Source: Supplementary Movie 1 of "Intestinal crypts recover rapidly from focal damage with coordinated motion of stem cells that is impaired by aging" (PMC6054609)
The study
The authors use femtosecond laser pulses to destroy one to three cells at the base of small intestinal crypts in living, anaesthetised mice, image the crypts through an abdominal window by multiphoton microscopy, and test the effects of ROCK inhibition and age.

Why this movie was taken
It is part of the basic description of single-cell ablation, here of one Lgr5+ stem cell at the crypt base. In the merge, green is GFP driven by the Lgr5 promoter (stem cells; Paneth cells appear dark) and magenta is Hoechst (all nuclei). Frames labelled "Nuclei" show nuclear labelling in grey; the letters a to q appear to mark individual nuclei. Printed labels run from "baseline" to "120 min". Image stacks in the study had 1 µm axial steps; whether successive frames here step through depth, time or display channel is not stated. No scale bar is visible in the first and last frames.

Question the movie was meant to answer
What happens to the targeted cell, and to the nuclei and GFP pattern around it, over the period after ablation?

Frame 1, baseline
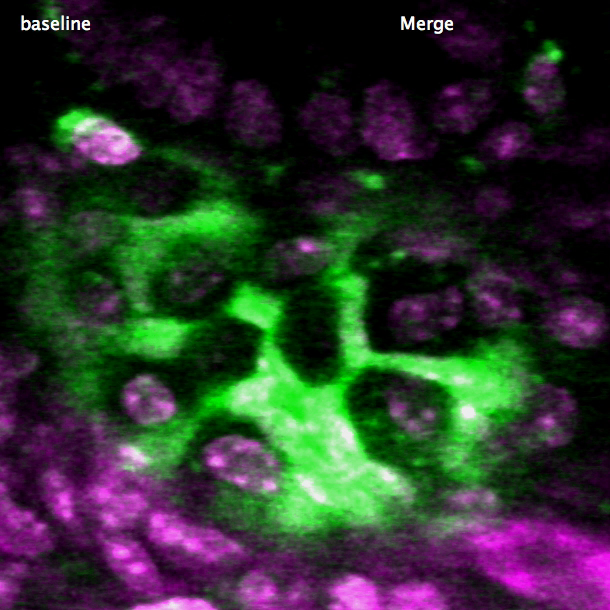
The base of a mouse small intestinal crypt is intact here, with Lgr5+ stem cells wedged between Paneth cells. The stem cells report Lgr5 promoter activity through GFP and fill the narrow spaces around rounded, GFP-poor Paneth cells, several with a nucleus in this plane. The dark profiles without a clear nucleus are probably Paneth cells cut through their granule-filled cytoplasm, although one could include the lumen. Hoechst shows bright chromocentres, typical of mouse nuclei, and the elongated, strongly stained nuclei outside the crypt probably belong to stroma.

In normal crypts, Lgr5+ cells divide and supply the epithelium, while Paneth cells secrete antimicrobials and provide niche signals such as Wnt3, EGF and the Notch ligands Dll1 and Dll4 (PMC7425583). Junctions and actomyosin hold this sheet together as a barrier, and neighbours compete for places at the base.

Killing one stem cell tests whether that barrier and the stem/Paneth pattern can be restored, either by neighbours closing in, which would probably need ROCK-driven contractility, or later by division. At baseline I see no gap, debris or clearly condensed, fragmented epithelial nucleus. The brightest GFP territory, reaching the crypt's stroma-facing edge, contains several stem cells whose borders are hard to separate, and the frame does not yet identify the target.

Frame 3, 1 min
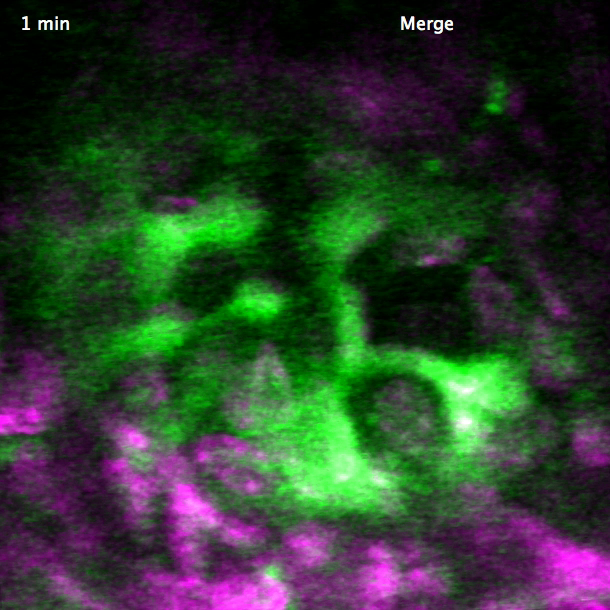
The laser has damaged the targeted stem cell, and its cytoplasm is probably escaping. The marked target was the GFP-rich wedge between Paneth cells, at the crypt-centre end of the brightest territory. One minute later its GFP has fallen to less than half, and its thin extensions between the Paneth cells are no longer distinct. A faint, wedge-shaped Hoechst-positive body remains there, probably its nucleus.

Soluble GFP can leave a ruptured cell within seconds, far faster than promoter shutdown could lower it. Weak, diffuse GFP now lies over both formerly dark Paneth profiles flanking the target, consistent with leakage around them or into damaged neighbours. A shift in focal plane could contribute, because nuclei have changed or blurred across the field.

The damage still looks local: the stem cells nearer the stroma-facing edge remain bright, and the Paneth cells one place farther from the target keep dark, sharply bounded cytoplasm. No empty gap has opened, and neither closure nor extrusion is evident yet.

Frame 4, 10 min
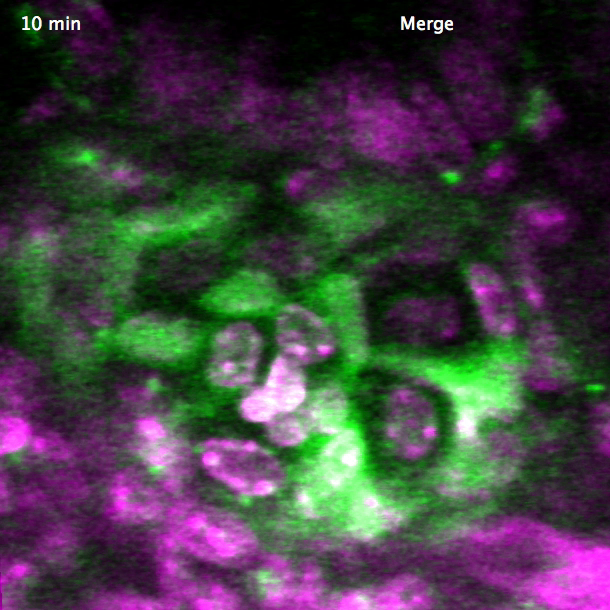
The targeted stem cell is now probably dying, its nucleus collapsing. Where the faint wedge lay at 1 minute, a compact, two-lobed Hoechst body has appeared, intensely stained with no separate chromocentres. That supports reading the wedge as the target's nucleus. A ruptured membrane could admit more Hoechst while chromatin condenses; within ten minutes this fits acute, necrosis-like pyknosis better than ordinary apoptosis, which usually takes longer. Its signal in the GFP channel could be Hoechst bleed-through or autofluorescence, so it need not mean retained GFP.

Two nuclei now lie in the Paneth territories flanking the target. Both keep distinct chromocentres, so if GFP haze at 1 minute meant injury to those neighbours, their nuclei have not collapsed with it. Two small, rounded Hoechst bodies beside the target could be neighbouring nuclei or fragments. Stem cells toward the stroma-facing edge remain GFP-bright. Nuclei are packed closely around the remnant with no open gap, but the sharper focus, perhaps at another depth, prevents me from calling this inward movement. The remnant has not been expelled.

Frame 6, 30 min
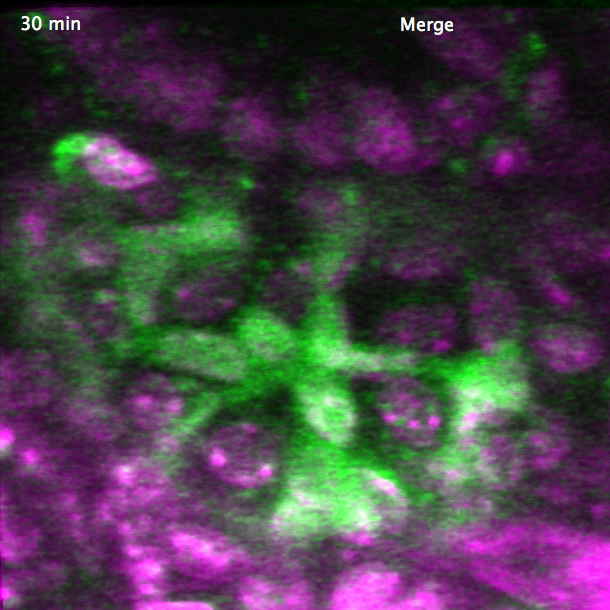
The crypt appears to be closing over the wound, with surviving Lgr5+ cells meeting where the dying cell lay. Its condensed nucleus had shrunk to one small body, roughly a third of its area, by 15 minutes and is absent from this plane at 30 minutes; GFP-bright stem cells now meet there like spokes, and one with a ring-like nucleus lies between two Paneth cells. I see no mitotic figure, and twenty minutes is too short for new cells to fill the space, so existing cells probably spread or slid in, perhaps pulled by actomyosin. In cultured epithelia, neighbours seal the basal side beneath a laser-killed cell in about 30 minutes (PMC7810754), so this pace is ordinary for such a closure. The Paneth nucleus beside the wound has become rounder.

The remnant may have been pushed out of the epithelium or broken down. However, the two GFP-poor nuclei beside it have also vanished and a stromal cell has come into view, so a depth change could explain part of this. The spokes suggest a cut across the crypt base, so extrusion could run out of plane.

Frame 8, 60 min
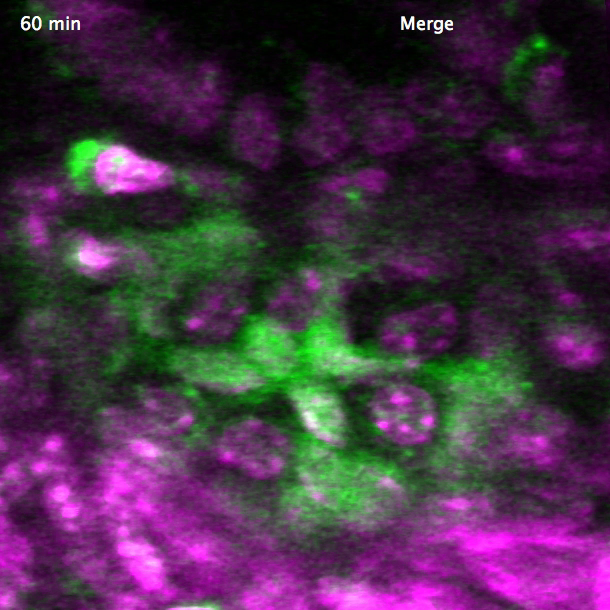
The repaired crypt base keeps tightening after the stem cells have met. The same GFP-bright stem cells still meet where the target died and their spokes still separate the Paneth cells, but the ring-like nucleus and the long nucleus facing it across the site have drawn closer by about a quarter of their separation since 30 minutes. No gap reopens, no condensed remnant returns in this plane, and I see no mitotic figure. The cytoplasm had therefore joined by 30 minutes while the cells went on being pulled or pushed together, probably through re-formed junctions and cortical tension, neither of which is labelled here.

The outer stem cells look dimmer, especially the cluster at the stroma-facing edge, but GFP usually lasts for many hours, so promoter shutdown could not explain a loss this quick. The Paneth nuclei beside the spokes have become sharper, with clear chromocentres, which points to a different depth. A GFP-poor nucleus is also clearer beyond the meeting point, another sign of refocusing, which weakens the absence of the two GFP-poor nuclei as evidence for rearrangement. Whether the remnant was extruded or degraded remains unresolved.

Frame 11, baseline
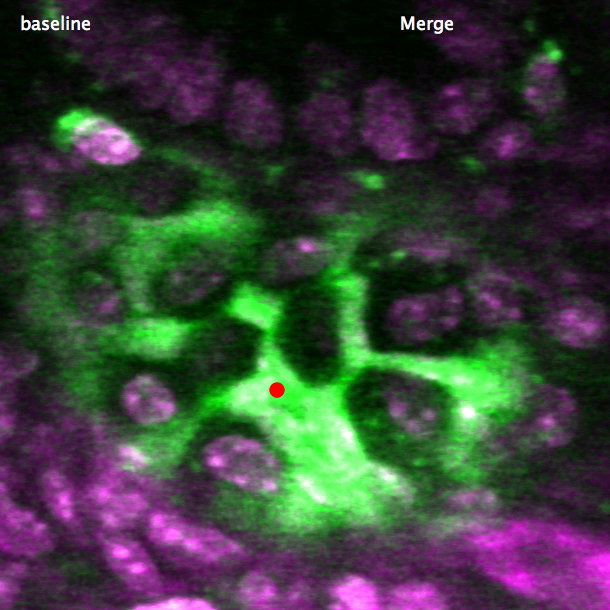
The movie has returned to its start, so the intact target and its marker are not regrowth. The repair remained stable through 120 minutes: the stem-cell spokes kept meeting near the former target, with no gap, returning remnant or clear mitotic figure. The GFP of the stem cells at the stroma-facing edge recovered from its 60-minute dimming, supporting an optical cause.

Set against this baseline, closure looks like rearrangement of existing cells. The Paneth nuclei beyond the wound remain recognisable in nearly the same order, yet the two dark profiles beside the target have given way to GFP-bright cells by the end. Stem cells from their far sides probably slid inward, while the Paneth cytoplasm was lost, squeezed aside or moved out of plane. These matching landmarks, and a bright stromal cell seen at both times, make a depth change less likely as the whole explanation, though it could still account for the lost profiles. ROCK-driven contractility is plausible but untested here, and extrusion remains unproven.

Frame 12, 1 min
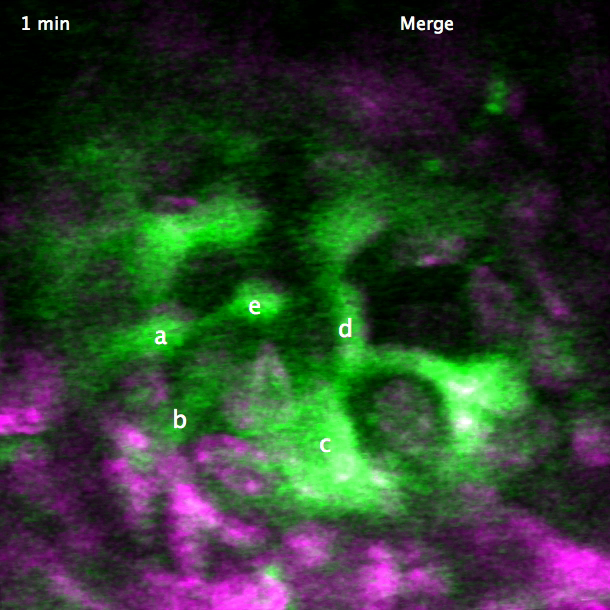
The rupture is confined to the targeted stem cell, and this replay now letters the stem cells around it. Within a minute the target loses more than half of its GFP and its arms between the Paneth cells fade, yet the cells marked a, c, d and e stay bright; b is weaker. That difference separates cells that merged at baseline: c and e touched the target's GFP territory but did not empty with it, so their membranes probably held. Cell e, joined to the target by a thin neck before ablation, now stands clear of it.

The pointed Hoechst body, probably the target's nucleus, still lies between c and the hazy Paneth territory beside b. None of the lettered cells has clearly moved into the site, so leakage precedes closure. Cell a lies across Paneth territory from the target and e at the far end of the lost neck, making both useful for testing my idea that far-side stem cells later slide inward. Blurred Paneth nuclei and the lost stromal cell suggest some depth change, so b's dimness need not mean injury.

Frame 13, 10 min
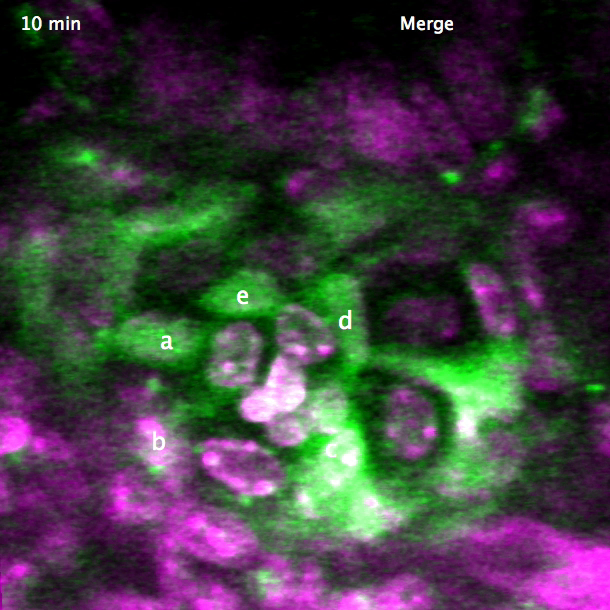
The target is dying in place while the surrounding stem cells have yet to move in. Its nucleus has condensed from the pointed body into a bright, two-lobed mass, while its sharply focused neighbours keep separate chromocentres, so focus alone cannot explain the collapse.

Stem cells a, e and d remain around the site with no net approach; e in fact lies slightly farther out than before ablation, which could reflect local swelling or a cut through a wider level of the crypt. Two GFP-poor, probably Paneth, nuclei separate a and e from the remnant. Cell c's GFP-bright territory lies closer, with a small nucleus in between. If far-side stem cells do slide inward, as I proposed, that movement must come later.

A Paneth cell beyond d has regained the nucleus it showed at baseline and lacked at 1 minute. This favours a depth change over inward migration for the nuclei now packed around the remnant. Label b falls on a Hoechst-bright profile with little GFP, so that cell's state cannot be judged in this frame.

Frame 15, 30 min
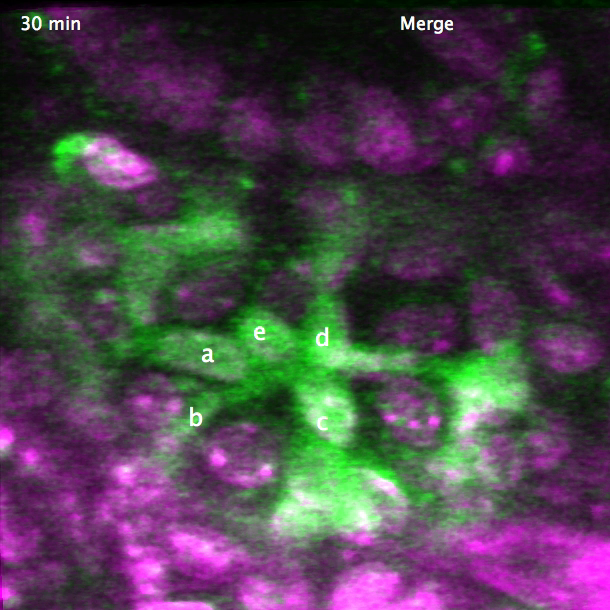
The surviving Lgr5+ cells now converge on the wound from several sides, and most of the closure falls after 15 minutes. At 15 minutes a, e and d had barely moved, while the dying nucleus had already shrunk to one small body. By 30 minutes that body has gone from this plane, and a and e have advanced to meet d and c in a rosette of GFP-bright cells.

Two flanking Paneth nuclei stay nearly in place, so whole-tissue drift cannot explain the convergence, and the inward arrows the authors added at 15 minutes match it. In cultured epithelia, crawling neighbours and an actomyosin purse-string act together to close over a laser-killed cell (PMC7810754); either could act here, but neither is labelled. The two GFP-poor nuclei between a, e and d and the remnant have also left the plane, perhaps displaced in depth, so refocusing may exaggerate the approach.

Label b now marks a thin GFP-positive strip reaching toward the site, so b is probably an Lgr5+ cell seen only partly in this plane.

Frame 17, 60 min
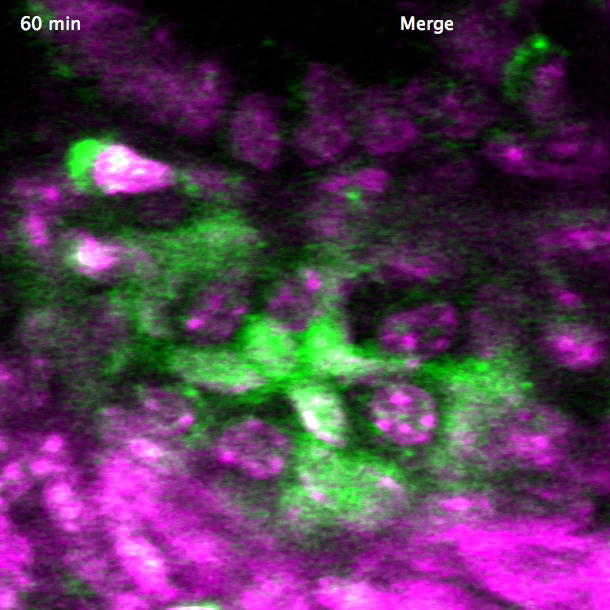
The stem-cell rosette is still contracting rather than merely holding. Cells a, e, d and c, recognisable without their letters, meet where the target died, and between 30 and 60 minutes a and c lose about a quarter of the distance between their nuclei, the larger part of it by 50 minutes. No new gap, returning remnant or mitotic figure appears. Inward movement is therefore slower than between 15 and 30 minutes but not over, as a sheet still under tension would behave; the junctions and cortical actomyosin that would carry such tension are not labelled.

At 50 minutes the cluster at the stroma-facing edge was still bright and cell d's outer arm and strip b were still clear. All three faded in the last ten minutes as several Paneth nuclei sharpened, which points to a new depth rather than GFP loss or retraction. Because the cells still meet in this apparently different plane, their contact probably extends through some depth, so refocusing is less likely to explain the whole convergence I described. Cell c's nucleus looks slimmer, perhaps compressed or simply cut elsewhere. The remnant's fate remains unresolved.

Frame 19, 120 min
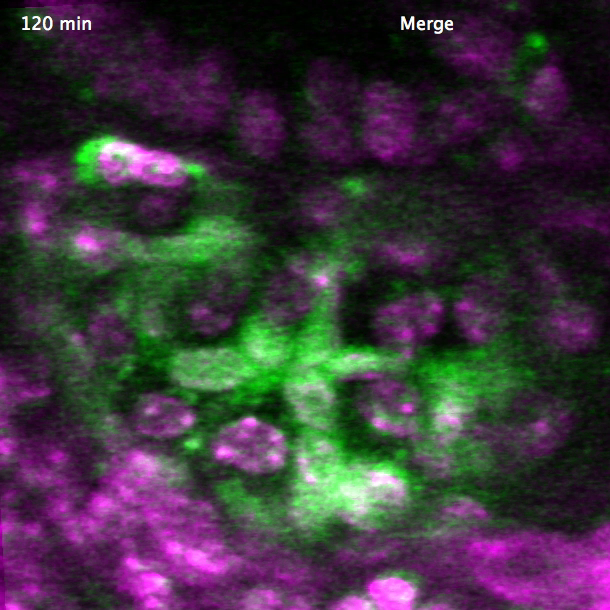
The repaired crypt base holds its new arrangement through the second hour, with the surviving stem cells still meeting where their neighbour died. The rosette persists at 75 and 120 minutes, with no new gap, returning remnant or mitotic figure. That supports closure by existing cells; mouse crypt-base stem cells divide about once in 24 hours or somewhat faster (PMC9534868), so replacing the lost cell by division would probably fall outside this movie.

Cell d's outer arm and the cluster at the stroma-facing edge had regained GFP by 75 minutes, too quickly for renewed expression to be likely, so their dimming at 60 minutes was probably a depth effect. Cell c's slim nucleus is broader by 120 minutes: either mechanical squeezing has relaxed or the plane has changed, so my suggestion of compression remains weak.

Paneth cells still lie between the stem-cell arms, so stem cells probably keep access to contact-dependent niche signals such as Notch ligands. The remnant's route out remains unresolved.

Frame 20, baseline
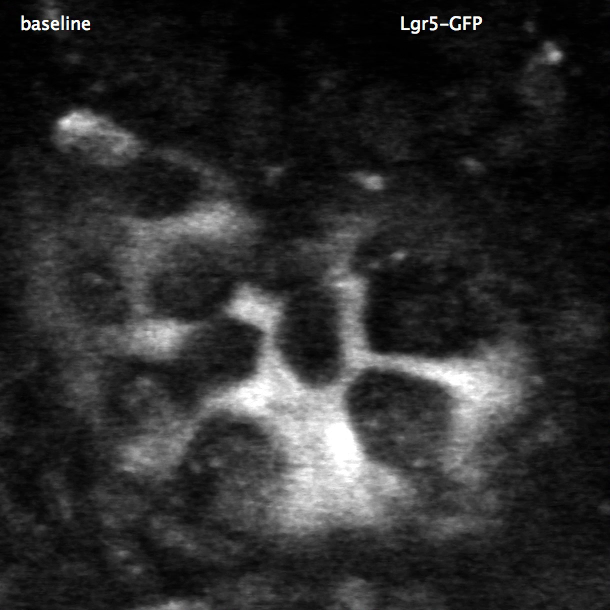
The movie has restarted before ablation, so the target's return is not regrowth. The GFP signal alone shows that Lgr5+ cells already form a nearly continuous network around the GFP-poor, probably Paneth, profiles. The target's wedge joins the knob of cell e through a thin neck, sends another arm toward b, and at its opposite corner meets cell d and an unlettered side arm. Because GFP marks cytoplasm rather than membranes, I cannot tell whose arm forms each link, but fading of the target's arms at 1 minute suggests some belonged to it.

Cell a's patch lies beyond a dark Paneth profile, yet even there slender links may reach the target by way of e. Closure could therefore involve shortening and widening along these paths, as well as sliding. By 120 minutes, broad GFP-bright cells occupy the place of the two dark profiles flanking the neck, although a depth change could contribute.

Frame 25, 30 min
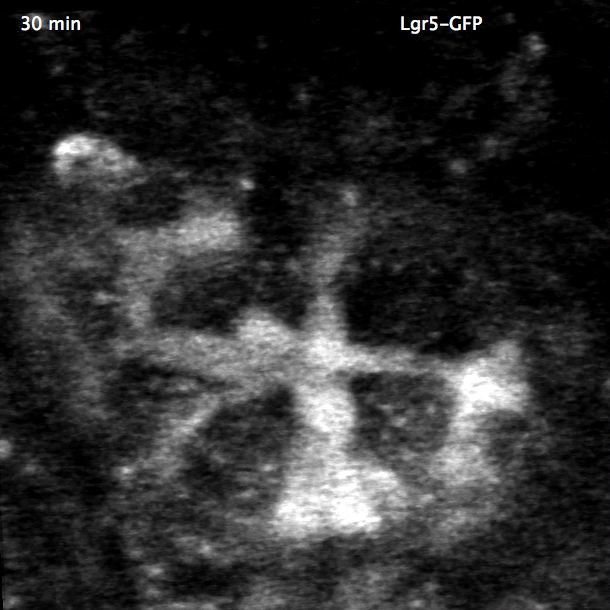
The surviving Lgr5+ cells close the site mainly after 15 minutes, and their GFP alone shows who owned which contact. The thin neck to cell e and the arm reaching toward b faded with the target within a minute, leaving e as a separate bright knob with only a faint thread toward a, so those links probably belonged largely to the target. Cell d's arm and the side arm that meets it persisted, so they are probably survivors' processes. Cells a and e widen by 10 to 15 minutes, and by 30 minutes broad GFP-bright bodies join a, e, d and c at the centre.

Closure therefore probably combines pre-existing contacts around c and d with fresh spreading from a and e. The dark profiles beside the neck were already hazy at 1 minute and grainy by 10 to 15, before the rosette formed, so squeezing by incoming stem cells cannot explain their initial loss; leakage, local damage or nuclei entering the plane might. The Paneth border between c and the side arm stays recognisable, arguing against a large depth shift there. Purse-string and crawling remain indistinguishable.

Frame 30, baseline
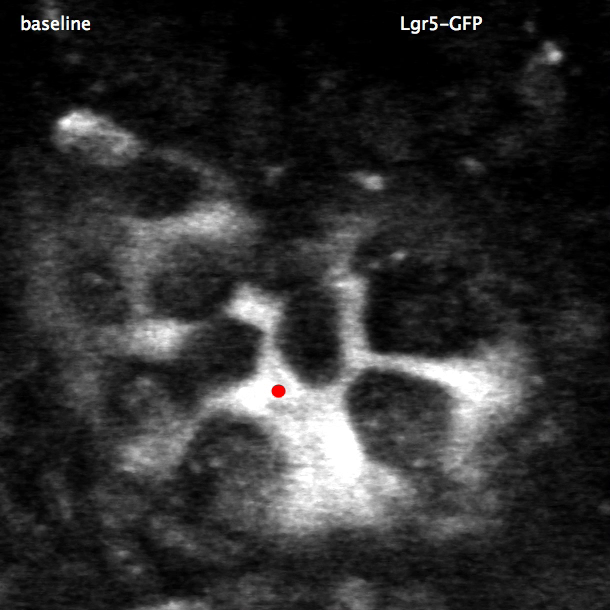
The repaired crypt base holds its closure from 30 to 120 minutes, with broad GFP-bright bodies on the side of a and e still joined to d and c and no reopened gap. This frame then restarts at baseline, so the target's return is not regrowth. The 60-minute dimming of the cluster at the stroma-facing edge largely reverses. Strip b, continuous to the junction at 50 minutes, is lost at 60, returns at 75 only as a thin, broken line and is not distinct at 120. Its flickering fits a thin process near the edge of the imaged depth, although gradual retraction is possible; losing GFP altogether would probably take longer.

Against baseline, the knob of e has moved inward by more than half its own nucleus's length, and GFP now fills the dark gap between it and a's patch farther out, so both cells have probably advanced. The cells meet slightly toward d and e from the ablation mark, and the mark's own position now borders the Paneth profile between b and c. That Paneth cell may have eased into part of the site, making closure a shared rearrangement rather than stem-cell movement alone, though a modest depth change could contribute.

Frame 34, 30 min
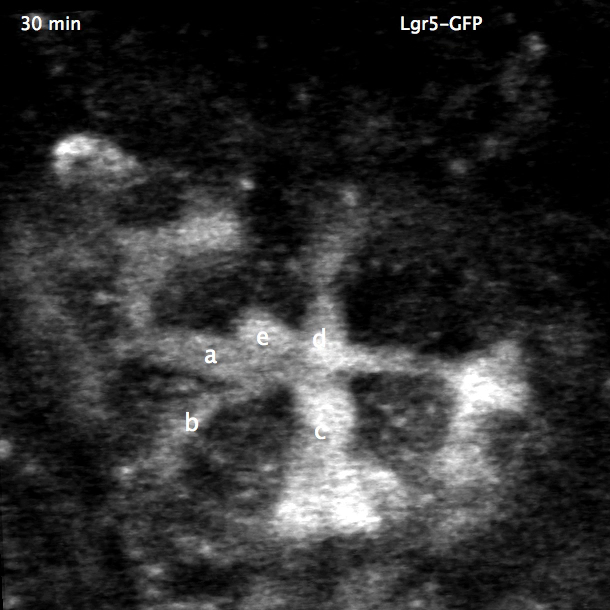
The surviving Lgr5+ cells close the wound from all sides, mostly between 15 and 30 minutes, after an early phase of leakage and collapse. Most of the target's GFP is gone within a minute, and at 15 minutes the centre is still dim and grainy. By 30 minutes cell a has advanced and broadened across the formerly dark Paneth profile, e has moved in at least as far to join it, and b forms a continuous strip to the centre.

Cells a and e bring their whole GFP-bright bodies inward, whereas c and d already touched the target and had less distance to cover before meeting. Tissue behind e shifts the same way, so e may be pulling followers along or being carried with them.

The Paneth cell between b and c also reaches farther toward the site, supporting shared rearrangement, although a depth change could add to it. Such advance would fit local protrusion or contractile pulling; GFP cannot separate them.

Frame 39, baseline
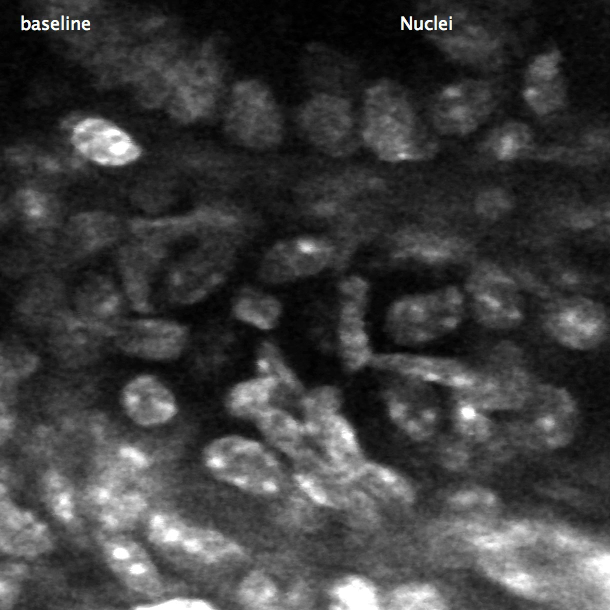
The closure holds from 30 to 120 minutes: a and e stay joined to d and c with no gap reopening. Strip b reaches the centre until 50 minutes, fades at 60, returns only as a thin, broken line at 75 and is not distinct at 120, even as the cluster at the stroma-facing edge regains GFP. Cell b may have let go or slipped in and out of the plane, so its contact looks less durable than a's, but this is uncertain.

The sequence then restarts before ablation, now with Hoechst alone, revealing how stem cells fit their niche. Their nuclei are slender and bent to fill the seams between Paneth cells, whereas the probable Paneth nuclei are rounder. Such deformable nuclei could let neighbours slide into a narrow space quickly, though bending does not prove they do.

The side arm meeting d contains its own elongated nucleus, so it is a separate stem cell rather than part of d. The brightest stem-cell territory also holds several overlapping nuclei, including a pointed one at the end of e's neck that may be the target's; none is condensed, consistent with an intact epithelium.

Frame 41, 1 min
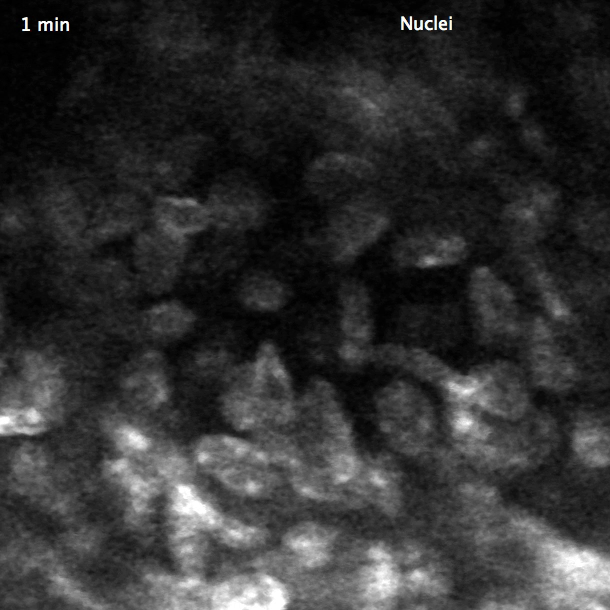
The laser has ruptured the target without immediately destroying its nucleus, so injury at 1 minute is mainly loss of cytoplasm. The ablation mark falls at the base of the pointed nucleus I tentatively assigned to the target, which strengthens that match. This nucleus was already pointed at baseline, so its wedge shape is normal packing rather than laser distortion. It still holds Hoechst and now merges with the broader body beside it; neither is condensed or fragmented, so chromatin collapse follows later.

The neighbouring tissue shows no coherent recoil or inward pull. The slender seam nucleus and the elongated one meeting it stay nearly in place, and the oval nucleus between the target and the stroma keeps its chromocentres. The small nucleus beyond the pointed tip sits slightly farther away, but a depth change could explain that, since a Paneth nucleus beyond the seam and a bright stromal nucleus have left the plane. Their loss therefore need not mean spreading damage.

